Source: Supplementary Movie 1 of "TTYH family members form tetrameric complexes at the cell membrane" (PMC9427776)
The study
The authors ask how many subunits make up mouse Tweety homolog (mTTYH) complexes in intact cell membranes and after detergent extraction, using cross-linking, single-molecule fluorescence microscopy and biochemical methods.

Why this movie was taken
It is a full recording from the single-molecule subunit counting experiments. A Xenopus laevis oocyte, its vitelline membrane removed, was injected with about 1 ng of cRNA for mTTYH3 carrying EGFP at its C-terminus, so each subunit carries one EGFP. Expression was kept low so that individual spots could be resolved. The animal pole was imaged about 18 h later at room temperature by TIRF microscopy (100x/1.45 NA objective) under continuous 488 nm laser illumination. Single greyscale panel; bright means EGFP fluorescence at or near the membrane. Images were collected at 30 Hz; the total real duration of this file is unclear, and many of its frames are repeats. No clock or scale bar is printed.

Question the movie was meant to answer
How does the fluorescence of individual, immobile spots behave over time under continuous illumination, and what might this say about the number of labelled subunits per spot?

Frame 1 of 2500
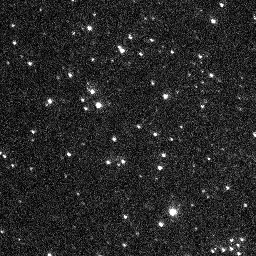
The oocyte has translated the injected cRNA and placed mTTYH3-EGFP complexes at or just beneath its animal-pole surface, sparsely enough that many appear as separate points. Normally such a membrane protein is inserted and assembled in the ER, then carried by vesicles to the plasma membrane. TTYH proteins span the membrane five times; they were proposed to be chloride channels, but structural work found no ion-conducting path [PMC8361169, PMC8617170]. With the vitelline membrane gone, the plasma membrane can lie close to the glass, and the evanescent field excites EGFP only within roughly 100-200 nm of it.

The experiment uses bleaching as a counter: each EGFP should go dark in one abrupt, essentially irreversible step, so the steps from an immobile spot indicate its labelled subunits. Immature or already dark EGFP makes this a minimum.

At this first frame much of the EGFP is still emitting, with more than a hundred diffraction-limited spots over a dim background. Their brightness varies widely, which could reflect subunit number, depth in the field or unresolved neighbours. The few brightest, haloed spots are probably clusters or EGFP-laden vesicles; they exceed the recording's display range, so their true excess is larger than it looks. One crowded patch holds several close neighbours. A single frame cannot show which spots are immobile or how many subunits each contains.

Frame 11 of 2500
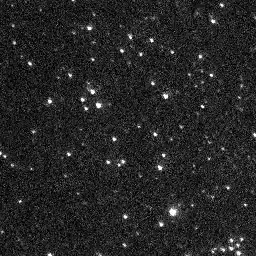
Most of the brighter mTTYH3-EGFP complexes stay in place over this short interval, holding position relative to their neighbours. They are probably tethered to the cortical cytoskeleton or held in crowded membrane, since a freely diffusing membrane protein should wander. This lets losses of light be assigned to one complex. Fainter signals are less constant, and some seem to shift or come and go, as mobile complexes or vesicles moving in depth could.

EGFP emission has begun to fall in places. The fainter partner of a close pair in the upper centre weakens and then goes dark while its neighbour keeps shining, and a few other spots dim or vanish. It is dark only in the last frame, so bleaching, blinking and movement out of the evanescent field are all still possible. One faint spot toward the lower left roughly doubles in brightness instead, which bleaching cannot explain; EGFP recovering from a dark state or a complex moving closer to the glass could. No subunit count follows yet.

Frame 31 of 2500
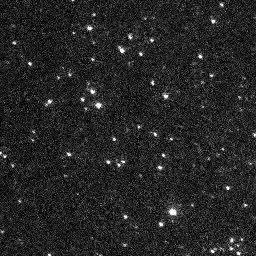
Individual mTTYH3-EGFP complexes are losing emitters while most of the brighter ones hold their positions, so bleaching and blinking are now both in play. An isolated spot right of the upper centre fades early to background and stays dark, as expected if its last active EGFP bleached. Another on the right, a little above midway, keeps shining for most of the interval and then drops to less than half; a remnant survives in place, so another EGFP may still be emitting there.

The faint partner of the upper-centre pair returns early and persists, so its darkness was more likely reversible blinking than bleaching, though a new complex arriving there is possible. Two left-hand spots also regain faint close neighbours that were lit at the start, which favours EGFP leaving a dark state over new arrivals. Such recoveries complicate counting: a single drop is not necessarily one subunit lost, and unresolved neighbours could add false steps. The brightest sources remain lit, probably because they contain many EGFPs.

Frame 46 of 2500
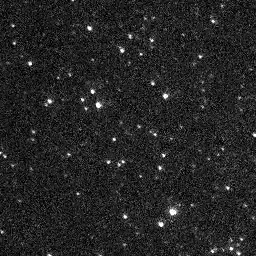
Some mTTYH3-EGFP complexes now lose only part of their light while staying in place, as expected if one EGFP bleaches and another in the same complex keeps emitting. A complex in the upper right collapses by mid-interval to about a quarter of its brightness, and one nearby dims early and remains somewhat lower; one in the lower left holds steady before weakening late. These partial losses suggest more than one active EGFP, though blinking, a shift in depth or an unresolved neighbour could mimic them, and no count follows yet.

Other sources lose more: a small one near the top, left of centre, nearly disappears at the end, too late to call bleached, and a member of the crowded patch weakens in stages.

Light also comes back: a source near the upper-left edge, dim at the start of the interval, returns at once to its earlier level, so dark-state recovery or depth change still competes with bleaching. The brightest source looks constant only because its centre is clipped; its unsaturated rim has faded by about a fifth, as steady bleaching among many EGFPs would produce.

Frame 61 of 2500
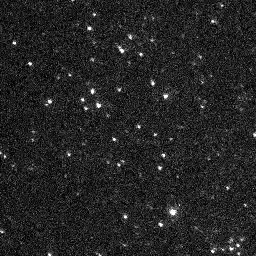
Stepwise loss is now clear in one of the smaller mTTYH3-EGFP complexes: the left member of a lower-centre trio stays bright past mid-interval, then drops over two samples to well under half its light without moving and holds a remnant, as expected if some of its EGFPs bleached and another survives. A complex near the upper-left edge weakens progressively to near background by the end, too recently to tell bleaching from a dark state.

The bright source left of centre looks unchanged until the very last frame, when it is weaker. One frame cannot separate bleaching from blinking or a shift in depth, and its clipped centre would hide small losses before that. It still holds much light, so it probably carries many emitters, as a cluster or vesicle would, and is a poor candidate for counting.

Gains continue too. A source near the top returns early at a place lit before and stays, and another left of centre appears only at the end. The upper-centre partner strengthens again, adding weight to blinking, although delivery of a fresh complex could explain the late spot.

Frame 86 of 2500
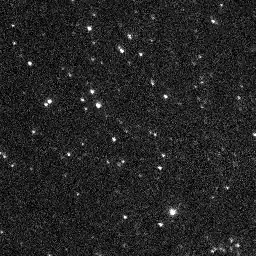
Several small mTTYH3-EGFP complexes lose most or all of their light without moving, as bleaching would predict. An isolated complex toward the lower-right edge keeps emitting until past mid-interval, then falls to background between two samples and stays dark to the end. Another near the centre drops late. One near the top falls early to a lower level that lasts, and the middle member of the lower-centre trio also weakens, so some active EGFP probably survives in both.

Other changes reverse. The large source left of centre regains its light at once, so its brief drop was not bleaching, and the upper-left-edge source that had gone dim returns and persists. EGFP dark states or shifts in depth explain both, although a newly arrived complex could mimic recovery. The source that had just lit left of centre is gone again, so it was a flash rather than a stable complex. The upper-centre partner also fades out and comes back at the same place, strengthening the case for blinking. Only drops that last are useful for counting subunits.

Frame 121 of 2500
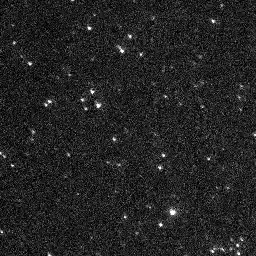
The immobile mTTYH3-EGFP complexes keep losing emitters, but blinking makes some of the steps reversible. A complex right of centre shows the problem: it stays bright at first, falls past mid-interval to under half its light, regains its light at the same place, then dims again. Bleaching cannot explain that recovery; an EGFP passing through a dark state, or a brief shift in depth, could. The upper-centre partner also vanishes and reappears once more.

Other losses hold so far. The brighter member of the close pair on the left dims modestly by the end, while its fainter neighbour flickers strongly. The right member of the lower-centre trio drops at once to a faint, unsteady remnant, so one of its EGFPs may survive. A complex just above and right of centre weakens, then drops steeply only at the end, too recently to call bleached.

The crowded patch regains a member at its lower edge early in the interval. That member was lit from the start and goes out again briefly near the end, so dark-state cycling is likelier than arrival. The brightest source fades slowly at its unclipped rim, fitting many EGFPs.

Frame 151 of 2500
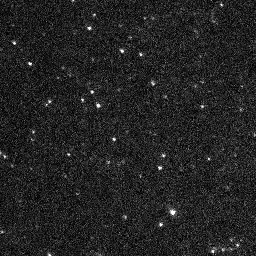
Partial losses appear in more of the immobile mTTYH3-EGFP complexes, as expected if one or more EGFPs bleach while another in the same complex keeps emitting. The isolated complex just above the upper-centre pair is bright past mid-interval, then drops sharply to under half in the same place, and the bright upper-right source falls early to a similar fraction. Neither has been low for long, so blinking or a shift in depth could mimic both.

Reversible changes continue alongside. The upper-centre partner brightens, fades and is dark by the end. The spot beside the brightest source dims and recovers in place, which fits a dark state better than bleaching. Just above and right of centre, the complex that had just dropped recovers and persists, so its loss was probably reversible; a new arrival remains possible.

The lower member of the left-of-centre cluster drops at once to a faint remnant and stays weak, the more convincing loss here. The brightest source is now plainly fading: its unclipped rim has lost about a third of its light in this interval, as gradual bleaching among many EGFPs predicts.

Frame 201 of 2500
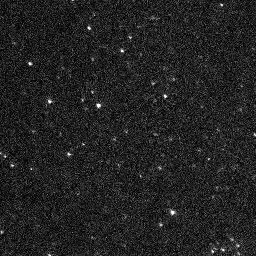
The population of immobile mTTYH3-EGFP complexes has fewer active emitters, as expected of continued bleaching, and one loss now comes in more than one level. The upper member of the vertical pair below and right of centre keeps its light at first, drops in quick stages to about a quarter, holds that level, and weakens again toward background by the end, as though two or more EGFPs went dark in turn. The upper-left-edge complex emits past mid-interval and weakens only late, and the source near the centre declines unevenly to about half. Flicker and noise still blur the steps, so no count is secure.

Recovery continues: the partial drops of the complex above the upper-centre pair and of the bright upper-right source both reverse for a time, so neither was simply one bleached subunit. The brighter member of the left pair and the complex right of centre also regain light, and the trio's middle member brightens, then fades. Dark-state cycling explains these returns in place better than repeated arrivals. The brightest source keeps fading slowly, its rim now well under half its starting level.

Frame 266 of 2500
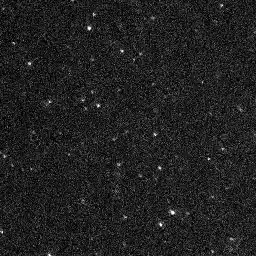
The mTTYH3-EGFP population keeps losing emitters, with emission now about a fifth of its starting level, and the crowded patch gives the clearest losses. Three of its members go dark abruptly and stay dark, but at separate times, one early, one before mid-interval and one past it, while an upper neighbour keeps emitting. Such staggered drops fit independent bleaching; a patch of membrane lifting off the glass should dim all of them together.

The right-of-centre complex that earlier recovered in place drops early and then flickers around a low level, with one stronger return, so its last EGFP may survive and its count stays uncertain. The source at the right edge is lit until about mid-interval, then falls to a faint remnant. The complex above the upper-centre pair goes dark just before the end.

Other changes reverse. The spot beside the brightest source vanishes late and returns, and the bright upper-centre complex dims and partly recovers, fitting EGFP dark states. The vertical pair's lower member strengthens late. One source right of centre appears early and is gone soon after mid-interval, perhaps a recovered EGFP, or a complex briefly entering the evanescent field.

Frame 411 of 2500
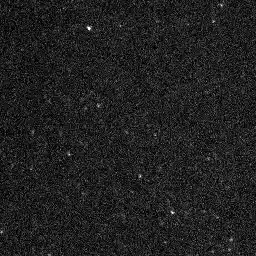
Sustained EGFP loss now outweighs recovery, leaving far fewer mTTYH3-EGFP complexes lit, as expected when continuous excitation bleaches a largely fixed set of emitters. The long-lived spot beside the brightest source cycles between bright and weak until past mid-interval, then falls to a trace and does not regain its strength, so bleaching is now more likely there. The bright complex in the upper left keeps emitting until about mid-interval and then settles at a faint trace. The one nearer the upper-left edge flickers on until just before the end. The immobile complex just right of centre weakens but keeps a faint remnant, suggesting another EGFP survives.

Dark-state cycling continues. The large source left of centre dims, brightens again, then falls to a weak level, while a lower-centre complex disappears and returns at the end. The brightest source has fallen far below its starting level and is no longer much clipped; it dips and partly recovers along the way, as a cluster with many bleaching and blinking EGFPs would. Slow arrival or depth changes remain possible, and no subunit count is secure.

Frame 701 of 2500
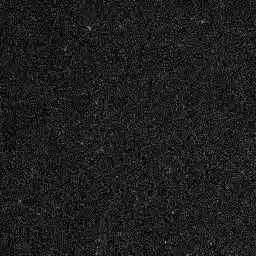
Continuous bleaching has now emptied most of the oocyte's visible mTTYH3-EGFP complexes of active emitters, leaving about ten faint spots at a time. The source that was brightest at the start, in the lower centre, is still lit early, weakens from about mid-interval and is nearly dark by the end apart from brief returns. Its long, graded decline fits many EGFPs bleaching one after another in a cluster or vesicle, so it cannot serve as a subunit count. A smaller lower-centre complex and the large source left of centre fade early and are dark or nearly so by mid-interval. The one near the upper-right edge keeps emitting until late and is dark only in the last frame, too recently to call bleached.

The complex near the top, left of centre, alternates between bright and weak several times in place. Dark-state cycling of surviving EGFPs explains this better than bleaching, with depth changes possible.

In the upper right, one emitter lights near mid-interval, holds a roughly constant level for about 60 frames and then goes out abruptly. That is how a single EGFP should behave, whether it recovered from a dark state or arrived in a less-bleached complex.

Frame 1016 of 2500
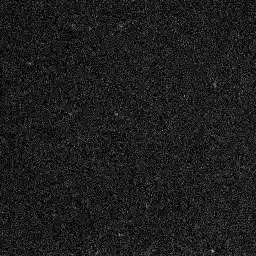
The visible mTTYH3-EGFP population is still shrinking, though more slowly: about ten or eleven spots are lit at a time early on and six or seven by the end, so bleaching still slightly outpaces return. The complex near the upper-right edge relights at first, then fades early and does not regain its strength, as expected if its EGFPs bleached.

Light also returns at old sites. The large source left of centre, nearly dark before, is lit again around mid-interval for about a hundred frames, fluctuating in place before it fades, and a member of the crowded patch relights at its former position soon after. Dark-state EGFPs in clusters that began with many emitters explain this most simply, though docking of fresh complexes at retained sites is possible.

The complex near the top, left of centre, is bright early, then fades to a trace in place, and the one in the upper left keeps a low, flickering level throughout. A bright spot near the centre lasts only a few samples around mid-interval and could be a recovered EGFP or a visiting complex. Such late emitters cannot give subunit counts, because their complexes' earlier bleaching histories are unknown.

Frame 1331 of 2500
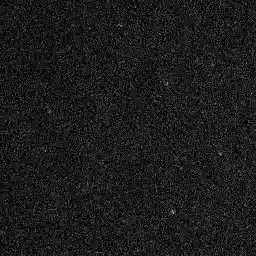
The oocyte's mTTYH3-EGFP population sinks to a few lit spots at a time, with occasional survivors or recovered emitters lighting while others go dark. The clearest loss is in the upper left: that complex flickers at a low level until late, about frame 1290, then stays dark. Its last active EGFP probably bleached, though a long dark state cannot be excluded. The complex near the top, left of centre, also fades to little more than a trace by mid-interval.

Light returning at fixed places supports dark-state cycling in tethered complexes. The original brightest source, right of the lower centre, begins to flicker again before mid-interval and is lit at the end at its old position; one toward the right edge is lit for a while, goes dark late and returns at the end. Slow shifts in depth could do the same. On the left, a weak emitter switches on late and holds its level.

A faint point near the top, close to the midline, has kept the same level since the first frame while everything around it bleached, and another lies just below and right of centre. Both are probably camera or background points rather than EGFP. Usable counting steps belong to the earlier decay.

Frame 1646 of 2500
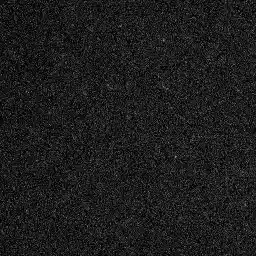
The oocyte's mTTYH3-EGFP population is now close to exhausted under the laser, with the membrane mostly dark and only a few weak emitters lit at any one time. On the left, the emitter that had recently switched on keeps one weak, nearly constant level throughout, the behaviour of a single long-lived EGFP, perhaps far enough from the glass to be excited weakly. The original brightest source, right of the lower centre, goes on and off repeatedly at its old site. Such returns favour EGFP dark-state cycling in a fixed cluster, so none of its single losses need be bleaching.

Other light is shorter-lived. The emitter toward the right edge is lit at the start and gone soon after. One in the upper right lights before mid-interval for about 50 frames and goes dark. Another, just right of the midline and above centre, brightens late and then stays at the same place as a weak signal, so it is probably tethered rather than passing through. Recovery of scattered EGFPs, or less-bleached complexes entering the evanescent field, would look the same.

The steady point near the top still shows no bleaching, and is best left out of any reading of EGFP.

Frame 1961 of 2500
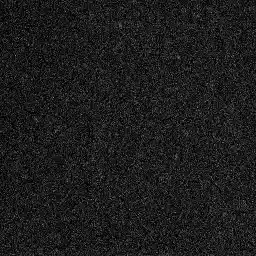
The oocyte's mTTYH3-EGFP population remains almost exhausted: most EGFPs stay dark, and only occasional recovery or arrival lights a complex. The clearest event is on the left, where the weak emitter that had held one level keeps it until late, about frame 1855, then falls to background between two samples and stays dark. One abrupt, lasting drop after so long a plateau is what bleaching of a single EGFP predicts. It does not show a single-subunit complex, because partner EGFPs may already be bleached.

The emitter just right of the midline and above centre stays at its place, brightens twice past mid-interval and is dark by the end, so it is probably a tethered complex whose EGFP blinked before it was lost. The original brightest source flickers more and more weakly at its site.

Two bright sources light the upper right late. One lasts only two or three samples, the other somewhat longer before fading. They could be less-bleached complexes or vesicles visiting the evanescent field, or EGFPs recovering in place; these isolated appearances cannot be joined into one moving complex. The source just below and right of centre is one of the unbleaching points, so its apparent changes are noise.

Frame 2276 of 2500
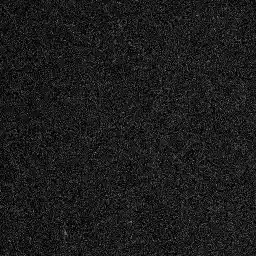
The oocyte's mTTYH3-EGFP population stays almost fully bleached, with rare emitters lighting against a dark membrane. Toward the lower left, an emitter switches on near the start and keeps one weak level in place to the end, with only noise-like variation. It behaves like a single EGFP that left a dark state in a fixed complex, or a newly arrived complex that became tethered.

Right of the upper centre, two spots appear together before mid-interval, one of them bright, and both are gone within a few samples. A third follows a little later near by, matching neither position. Unlike them it does not simply vanish: it brightens for several samples, fades and flickers again at the same place, so it is more likely a tethered complex with a blinking EGFP than a passing vesicle. The first two could be a mobile complex, a vesicle or separate EGFPs recovering briefly.

The old bright sites are now almost silent, so those clusters probably have little recoverable EGFP left. No usable subunit step is added.

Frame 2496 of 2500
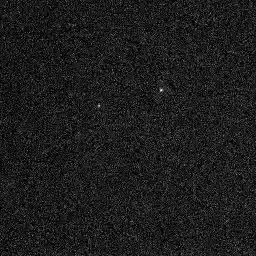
The oocyte's mTTYH3-EGFP remains almost fully bleached, but one late emitter lasts. Right of the upper centre, the complex that flickered before lights again early, near frame 2306, and stays at the same place to the end at a nearly constant level. It is probably tethered, with one EGFP that left a dark state for good; a less-bleached complex that docked there cannot be excluded.

A close neighbour just above it lights before mid-interval, holds a similar level for about 55 frames and then goes out abruptly, by bleaching, a dark state or departure. On the left, the site of the former large source lights around mid-interval and flickers to the end, with fades and returns in place, again favouring dark-state cycling in an old cluster. The weak lower-left emitter goes dark early. The unbleaching point near the top also goes out abruptly, so it could have been an unusually long-lived emitter rather than a camera point.

Overall, the movie shows a largely irreversible loss of EGFP from immobile complexes, with some partial drops consistent with several labelled subunits. Blinking and late arrivals leave the exact number undecided; that needs intensity traces from many stable spots, corrected for dark EGFP.

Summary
The oocyte translated mTTYH3-EGFP and placed complexes at or just under its animal-pole membrane, where the evanescent field excites EGFP. Each EGFP should bleach in one abrupt step. Times are frame numbers, because repeated frames make seconds uncertain. At frame 1, more than a hundred spots of widely differing brightness were lit, and most brighter ones stayed in place, probably tethered. From frames 11 to 151, complexes dimmed partially or went dark in place, while some regained light, probably by leaving EGFP dark states. Summed emission fell to about half near frame 105, a fifth by 266, a fourteenth by 400 and a fiftieth by 700; clipping of the brightest spots means the true early loss was larger. The brightest source faded gradually from the start, its centre hidden by clipping. The number lit kept falling, from about ten at 701 to about four after 1100. Some late emitters recurred at old sites, favouring dark-state cycling; others were brief, and could be recovered EGFPs or less-bleached complexes arriving by diffusion or vesicle.

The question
Partly answered. Immobile complexes lose fluorescence largely irreversibly, often abruptly, though blinking interrupts the decline. Frames 1, 61, 266 and 1331 show the population loss. Some spots fall through an intermediate level, as if holding at least two active EGFPs: the left member of the lower-centre trio (frames 51-61) and the upper member of the vertical pair (166-201) drop to about a third of their light before fading further. Others go dark in one drop (near the lower-right edge at 76; crowded-patch members at 206, 226 and 241). Late emitters with one level and one loss, which are probably single EGFPs, mostly have about half the starting brightness of the two-level spots. Cryo-EM found TTYH3 as a dimer, with calcium-bridged cis-dimers in mouse TTYH3 [PMC8361169, PMC8617170]. The movie is compatible with a dimer but does not establish it: recoveries (86, 121, 201), depth, clipping, unresolved neighbours and non-fluorescent EGFP all distort counts. The brightest sources are probably clusters or vesicles, and a few points that never bleach are probably not EGFP; neither should be counted. A subunit number needs intensity traces from many isolated spots, fitted with a model of EGFP maturation.

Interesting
1. Late light returned at original bright sites: the large left-of-centre source's at frames 821-931 and 2371-2496, and the brightest source's as repeated flashes from about 1150 to 1900. Clusters with many EGFPs may keep rare dark-state survivors. Moderately confident; docking of fresh complexes at a retained site is possible. Repeat in fixed oocytes, or test whether brief 405 nm light revives EGFP there.

2. The crowded patch held about eight close neighbours at frame 1, which went dark one by one while another stayed lit, arguing against the whole patch leaving the glass. One member relit in place near 876-921. It could be a delivery site or a membrane fold. Low confidence. A second membrane or cortical marker in another colour would help decide.

3. A late emitter right of the upper centre flickered from about 2126, then held one level from about 2306 to 2496, where no bright source was evident at frame 1; a neighbour held a similar level from 2341 to 2396 and vanished in one drop. They may be newly arrived, then tethered complexes, or EGFPs recovering from darkness. Low confidence. Dark intervals, trafficking blockers and actin disruption, with tracking of the original frames, could distinguish these.

